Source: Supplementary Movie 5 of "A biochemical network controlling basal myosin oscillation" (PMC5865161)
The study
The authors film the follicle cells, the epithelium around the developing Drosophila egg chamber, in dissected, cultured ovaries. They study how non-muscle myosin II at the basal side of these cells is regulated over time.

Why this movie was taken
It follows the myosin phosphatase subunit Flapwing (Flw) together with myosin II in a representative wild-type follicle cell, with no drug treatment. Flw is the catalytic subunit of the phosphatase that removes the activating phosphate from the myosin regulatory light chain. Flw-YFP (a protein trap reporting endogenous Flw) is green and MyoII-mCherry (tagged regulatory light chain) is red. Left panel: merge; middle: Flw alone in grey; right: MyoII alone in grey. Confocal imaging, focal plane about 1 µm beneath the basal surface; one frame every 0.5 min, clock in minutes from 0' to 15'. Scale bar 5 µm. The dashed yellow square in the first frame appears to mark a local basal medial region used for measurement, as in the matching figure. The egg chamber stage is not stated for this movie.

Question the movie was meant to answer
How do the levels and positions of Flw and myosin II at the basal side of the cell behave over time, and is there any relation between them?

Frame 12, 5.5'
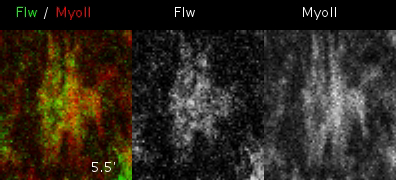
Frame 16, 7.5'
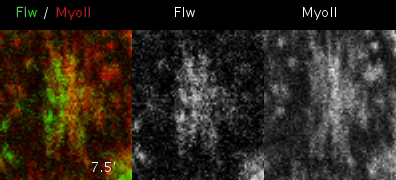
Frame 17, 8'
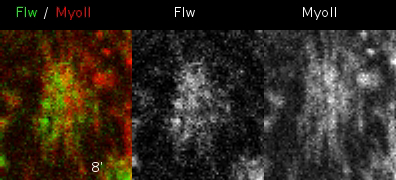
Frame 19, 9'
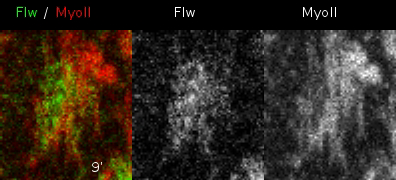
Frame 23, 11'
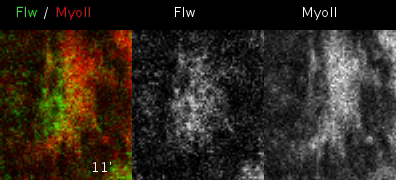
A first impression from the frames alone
Flw keeps a nearly fixed medial domain while the MyoII domain migrates to one side of it. Seen: MyoII and Flw roughly share the medial zone early on. From about 8' MyoII builds on one side and forms a band at 11-12', while Flw stays where it was, so the two become neighbouring half-overlapping stripes still visible at 15'. Total Flw changes little while MyoII changes more than twofold. Inference: Flw may sit on a slower scaffold, or mark cortex that myosin has recently left. Successive pulses would then be displaced sideways from the phosphatase-rich zone, a spatial form of negative feedback rather than a purely temporal one. The background asks about levels and positions but does not predict a lasting side-to-side segregation inside one cell.

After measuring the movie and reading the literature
Phosphatase zone stays put while myosin shifts sideways
In one fly egg-chamber cell the zone of myosin phosphatase hardly moves while myosin builds up to one side of it, but in the only other comparable cell that sideways offset was brief and then reversed, and the phosphatase changes weakly with local myosin in both.

What is missing comes first. The finder's refutation tests need z-stacks, a membrane marker and many cells; none exists here. Two cells are usable, Movies 5 and 9, and the lasting offset appears in one of them.

In Movie 5 the phosphatase subunit Flw holds its ground. Its centroid wanders 1.2 px across the bundles against 4.0 px for MyoII, in every one of nine analysis settings. MyoII lies to one side, by about 2 µm at 9' and 1.2-1.7 µm from 11' to 15'; the size depends on threshold, the direction does not. Fine texture in the two channels is registered to a pixel in the medial cell, so this is no channel shift.

Three details need correcting. The offset is present by 1'. MyoII does not migrate as a body, since a central strand persists while the early pulse is centred left of Flw and the later one right. And Flw changes with local MyoII, correlation 0.34 at zero lag and 0.32 at half a minute.

Movie 9 both supports and limits this. Flw is again steadier across the bundles in nine of nine settings, though along them one setting reverses the order. The offset reaches 2 µm near 10', vanishes, and ends slightly reversed. The local correlation is present, but peaks at zero lag, and bleed-through could supply much of it. In Movie 10, where Flw is being clustered, it does not survive bleed subtraction. In Movie 3 the partner subunit MBS moves more than MyoII, with a bright edge line confusing the measure.

Spatial negative feedback is not supported: MyoII rise was anticorrelated with preceding Flw in three of seven pulses. An immobile scaffold is unlikely, because Flw exchanges within about a minute.

The source paper holds most of the ingredients. It plots total Flw nearly constant and local Flw trailing, states that ROCK activation starts preferentially on one side of a cell, and models it. Fig. 2g shows this very cell with the colours apart at 9 min, uncommented. It does not measure the steadiness of the Flw outline or the offset, and speaks of Flw redistribution and flow, while Fig. 4 shows flow for ROCK and MyoII only.

My reading, inferred, is of asymmetric MyoII pulses over a broad, stable phosphatase pool that responds slightly. That ROCK placed these pulses is untested, and tilt or a neighbour's myosin may contribute to the offset. The steady outline is the part worth following; the lasting segregation should be treated as one cell's behaviour.

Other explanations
1. Spatial negative feedback (new pulses displaced from Flw-rich cortex): about 7%. For: the 11-13' pulse is right of Flw. Against: correlation of MyoII rise with preceding Flw was 0.28, -0.28, 0.25 (Movie 5) and -0.28, 0.25, 0.11, -0.09 (Movie 9): negative in 3 of 7 pulses, two of the seven being small. Only 2 cells; a weak bias is not excluded.
2. Flw marks cortex MyoII has just left: about 5%. Against: Flw pattern hardly changes over 10 min in Movie 5 (0.81), and any follow-on is at most about 1 min.
3. Immobile slow scaffold: about 5%. Against: Flw recovers in tens of seconds (54±21 s in text; Fig. 5c) and diffuses (Supp. Fig. 5a). A fixed docking zone with exchanging Flw is allowed.
4. Tilt, focus, or neighbouring-cell MyoII as main cause of the offset: about 17%. For: upper-right blobs from 7.5', no membrane marker, bottom-right neighbour Flw falls 72 to 28, no lasting offset in Movie 9. Against: central Flw outline stays in place.
5. Channel misregistration: under 1%.

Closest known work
Nearest: PMC5865161 (source, opened). Same cell; constant total Flw, trailing local Flw, one-sided ROCK onset. Left as new: the centroid measurements, i.e. the steadiness of the Flw outline (2 of 2 cells across the bundles) and the offset (lasting in 1 of 2).
PMC4759631 (opened, passages): Flw-YFP dotted along basal actin/myosin bundles at S9, Pearson 0.62/0.60. Same place and partial overlap; in the passages read, no joint Flw/MyoII movement over time.
PMC5399299 (opened, passages): adhesion and stress-fibre extent set where medio-basal ROCK and MyoII lie. Same idea of a limited territory; no Flw position in passages found.
PMC7263567 and PMC11001887: seen only as search results, not opened.

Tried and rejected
Channel shift. Repeated frames, saturation, bleaching. Choice of threshold/background as the source of Flw steadiness (9 of 9 settings in Movie 5; one reversal along the bundles in Movie 9). Pure bleed-through as the whole local correlation (not sufficient in Movie 5; less clear in Movie 9; cannot be excluded in Movie 10). Whole-domain brightness/focus (correlation 0.35 after removing frame mean). Pulse avoidance of Flw (negative in 3 of 7 pulses). Movie 3 and Movie 10 as clean replicates.

